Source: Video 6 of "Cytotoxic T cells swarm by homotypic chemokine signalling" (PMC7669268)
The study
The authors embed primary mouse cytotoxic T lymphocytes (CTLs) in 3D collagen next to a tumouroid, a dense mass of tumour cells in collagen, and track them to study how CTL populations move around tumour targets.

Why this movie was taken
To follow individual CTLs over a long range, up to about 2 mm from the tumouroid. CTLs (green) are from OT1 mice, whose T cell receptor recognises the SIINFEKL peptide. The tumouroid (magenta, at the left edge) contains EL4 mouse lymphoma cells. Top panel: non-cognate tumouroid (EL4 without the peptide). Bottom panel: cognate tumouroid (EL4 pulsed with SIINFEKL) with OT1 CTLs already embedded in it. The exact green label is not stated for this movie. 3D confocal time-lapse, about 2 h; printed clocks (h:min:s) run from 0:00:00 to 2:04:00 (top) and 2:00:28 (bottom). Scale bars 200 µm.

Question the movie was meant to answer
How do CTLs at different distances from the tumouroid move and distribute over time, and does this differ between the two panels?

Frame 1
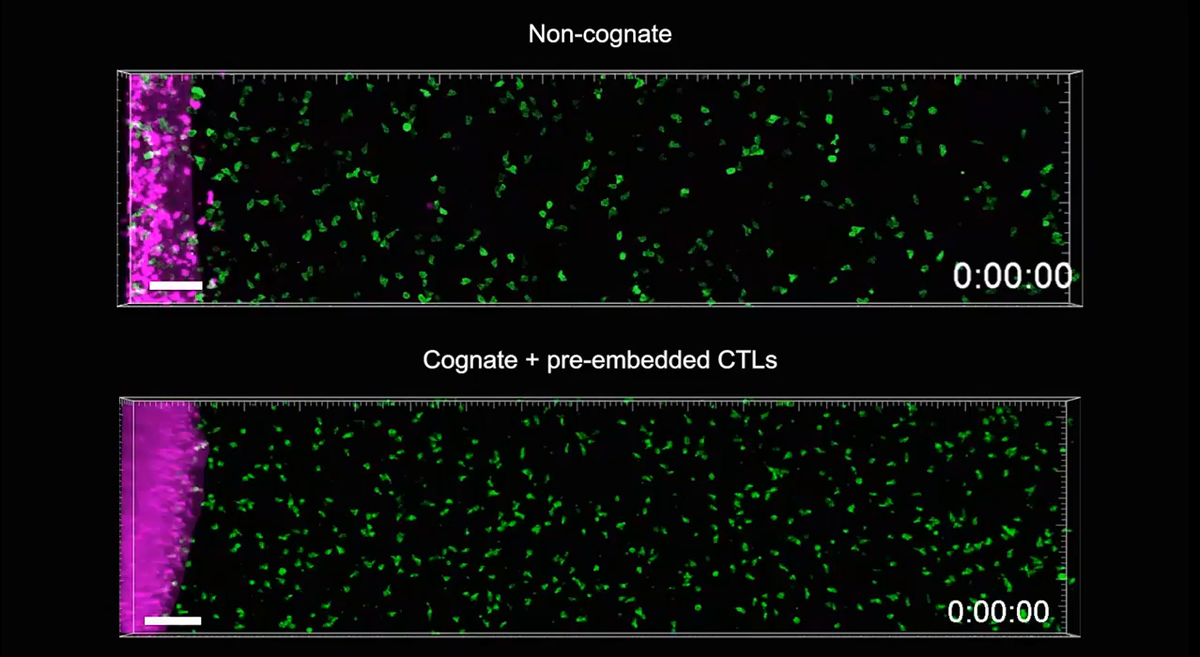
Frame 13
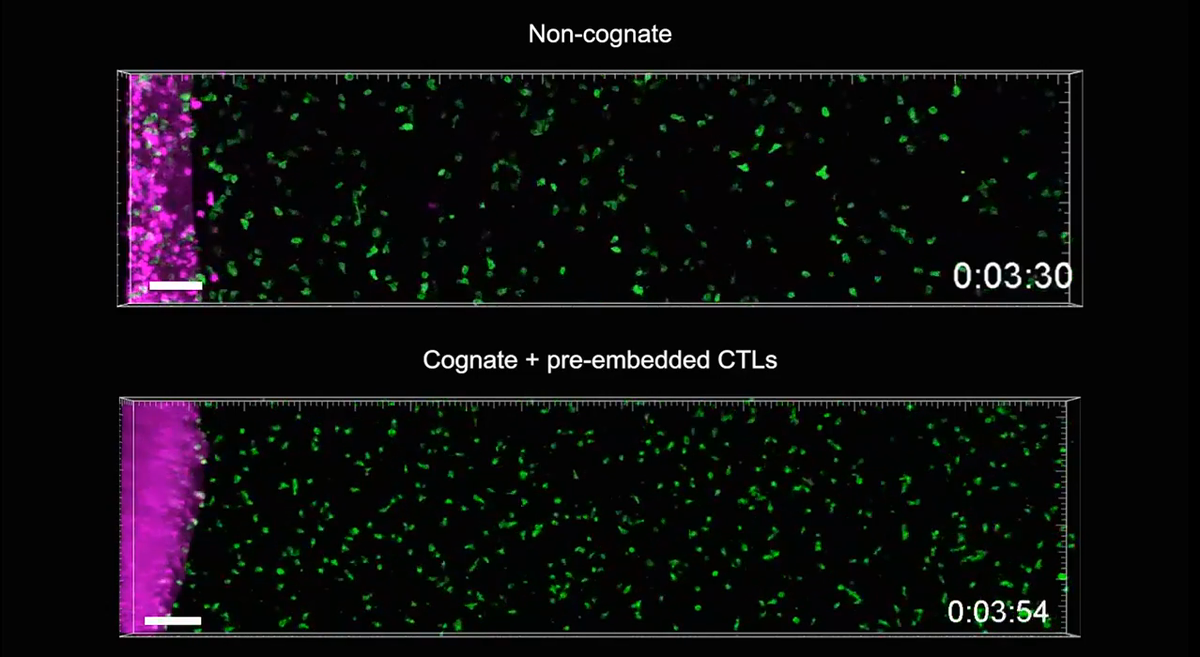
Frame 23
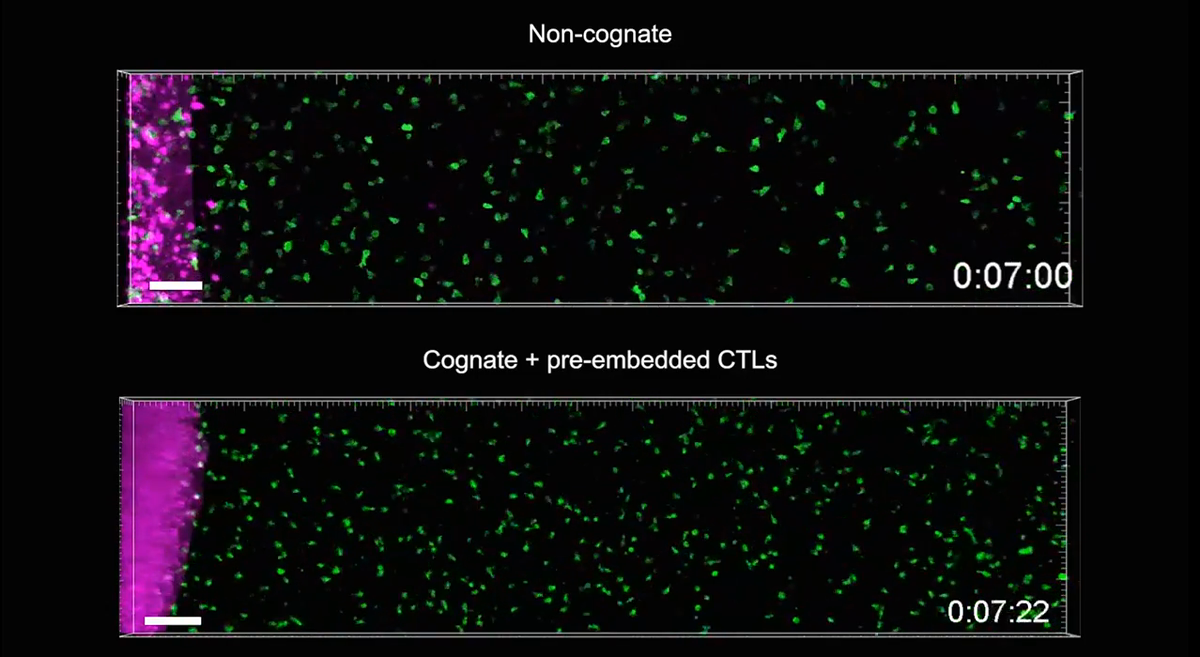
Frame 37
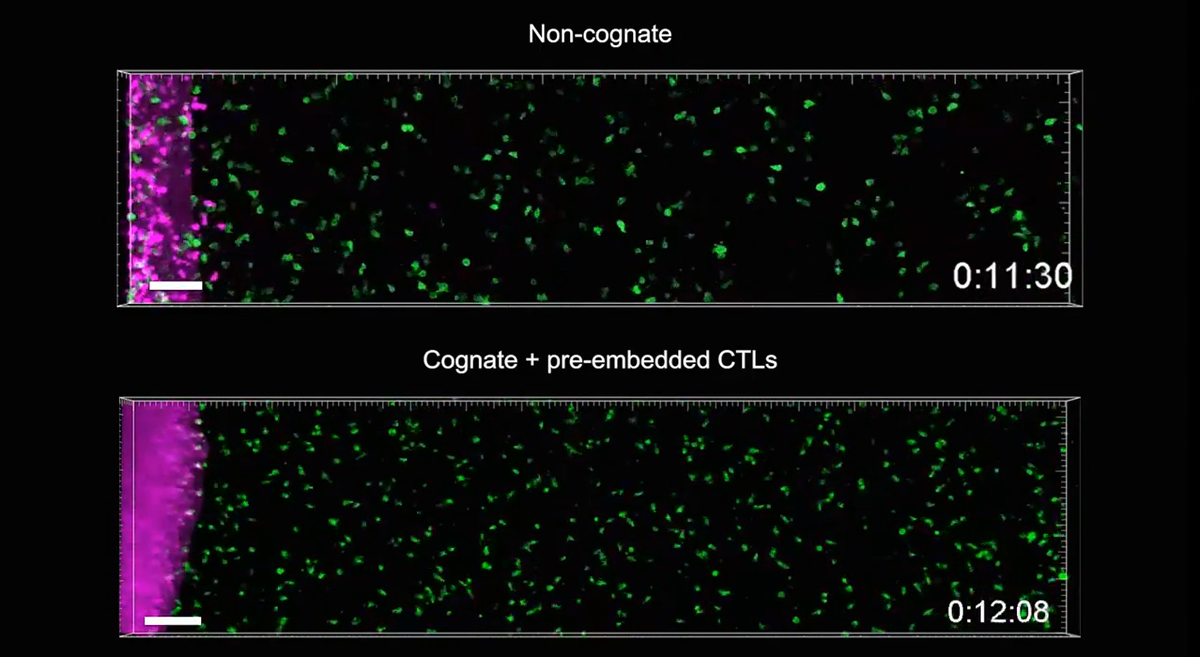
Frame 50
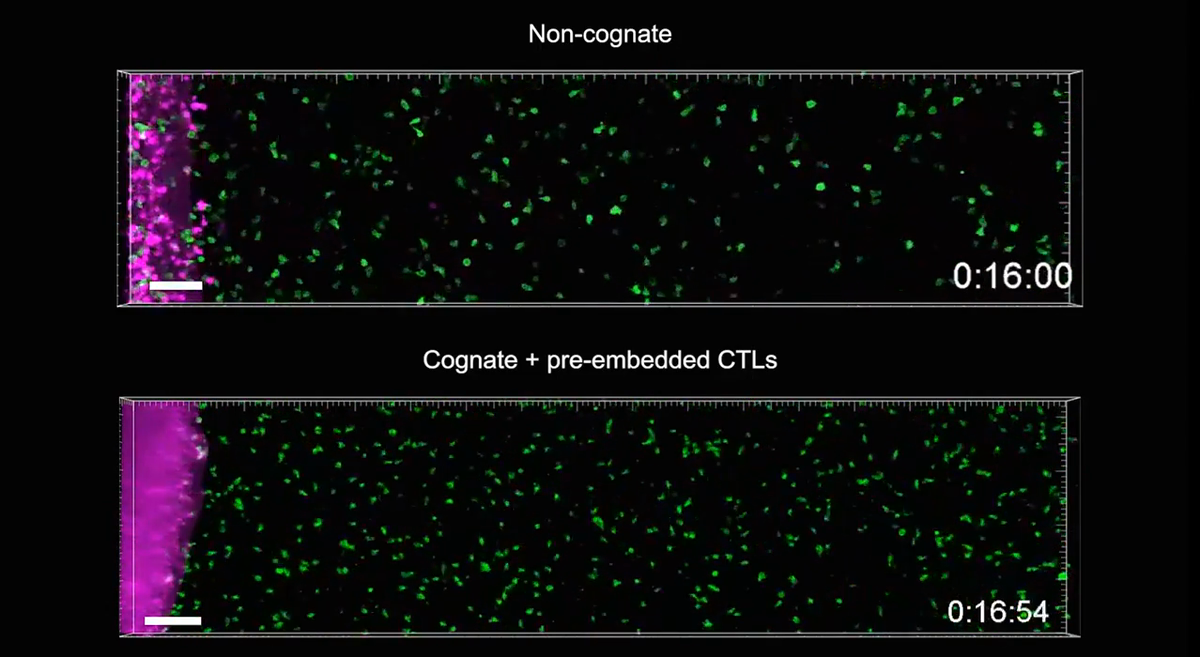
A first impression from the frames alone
A wave of inward CTL migration spreads outward several times faster than CTLs crawl. The notes record an inward bias at 0.4-0.8 mm in the first minutes, at 0.8-1.6 mm by 22-28 min, at 1.6-2.6 mm by 28-34 min and at the far end by 59-65 min. The front therefore advances at roughly 40 µm/min, while responding cells drift in at 4-7 µm/min. The non-cognate gel shows no such sequence. CTLs far from the tumour cannot have touched it, so a signal must travel through the gel. A front that keeps near-constant speed and an undiminished 70-80% bias over millimetres would be hard to get from one diffusing source and would suggest relay, in which responding CTLs emit more attractant. A source active before imaging, with a low response threshold, could look similar. The shape of the front curve (distance against time or against its square root) has not been tested finely enough to decide. Absolute distances depend on the printed scale bars.

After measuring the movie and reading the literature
Tumour's call to T cells spreads outward
T cells in one gel beside a tumour mass they recognise turn towards it in sequence, nearest first and farthest last, as the attraction spreads about three to four times faster than the cells crawl; the source paper already reports and plots this wave.

What is not shown comes first. This is one cognate gel and one control. Nothing in these movies blocks the signal, so its cause rests on the paper. Neither of the two other movies opened could test the wave, and gel pulling could not be checked close to the border.

The wave itself is clear. Tracking cells after removing repeated frames, I found the 16-minute window of strongest inward bias in each of seven distance bins. Going outward the windows start at 0, 4, 16, 20, 44, 40 and 64 min. In them 446 of 580 tracks move inward, and all seven bins exceed a sign-flip null. Choosing the best window inflates such numbers, so the control was searched in the same way: 196 of 307 tracks, no bin above the null, and no order with distance. Fourteen static objects barely move over more than 100 min. The last bin is weaker, 53 of 81, so the bias is not undiminished.

The front moves at about 11 px/min and cells crawl at 3.25, a ratio of three to four. The reader's 40 µm/min follows from the printed bar. Fig. 3A seems to show the same field, matched by eye, with an axis implying about half that scale, so the front may be nearer 20 µm/min. Cell size agrees, but the paper's cell speeds lie between the two scales, so absolute speed is uncertain.

The relay suggestion is not supported. A diffusing source with a saturating response fits as well as a constant-speed pulse, though the bootstrap does not separate them. In simulation the comparison does separate them; the observed value falls outside both ranges, much nearer diffusion. Simulated diffusion also gives a straight-looking front. Against diffusion alone, measured drift between 240 and 720 px exceeds the fit, for example 1.60 against 0.97 px/min. A source growing as more cells engage could explain this, but I did not model it.

The source paper has the finding already. It names 'a moving wave of chemoattraction', cites this movie and plots it in Fig. 3E from three pooled experiments beside a flat control. It shows a CCL3 gradient, loss of bias with pertussis toxin and without CCR5, and argues against relay because unengaged cells do not raise CCL3 or CCL4. Relay-driven fronts are treated for neutrophils in PMC7781602. What is left is a front speed, a shape comparison that does not demand relay, and a probable scale-bar error.

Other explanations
1. Relay by responding CTLs: about 7%. For: peak drift holds better with distance than the diffusion fit to about 700 px. Against: the authors report that unconjugated CTLs in cognate supernatant do not raise CCL3 or CCL4 and say this excludes relay (their supplementary files were not available to me). As stated it covers CCL3/CCL4 only.
2. Source growing as arriving CTLs engage (the authors' positive feedback, Fig. 7), diffusion still carrying the signal: included in the main explanation. It might account for the poor amplitude fit; I did not model it.
3. Source active before imaging: bias is already present in the first window near the border (66/85). Fitted start about 1 min before frame 1 (0.5-2.5), model-dependent.
4. Gel contraction or drift: about 1%. 14 static objects hardly move and the control is flat; not testable within 197 px of the border.
5. Chemokinesis alone: rejected, because the bias is directional. Early speed is raised out to about 480 px (4.1 px/min), but also near the border in the control.

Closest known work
PMC7669268 (source, opened): same experiment, wave, control and diffusion explanation; relay considered and rejected. Left as new: only a front speed, a front-shape comparison, and a probable scale-bar error.
PMC7781602 (opened, passages): theory of diffusive relays, applied to neutrophil swarming. Same: a signal front crossing a field of migrating cells, diffusion compared with relay. Differs: neutrophils and LTB4, relay favoured.
PMC7372224 (abstract opening only): neutrophil swarming; different cell and signal.

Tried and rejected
Square-root front with the same flexible pulse: worse than linear by 1292-2837. This went against the simplest diffusion picture, but a full diffusion model with saturating response fits as well as linear. The first square-root pulse had a start time at its limit. Constant-concentration source: worse than the constant-flux source (36,705 against 33,814). In a check flux beat a rigid wave in the bootstrap (-3298 to -817), but not the more flexible wave of a check, so I do not use the first result. Video 5 as a replicate: field too narrow, bias weak. Video 2: too sparse in time. Separate speed wave: not distinct from the control. Frozen cognate frames after about 349 excluded. Five searches found no later T cell relay paper; not proof of absence.

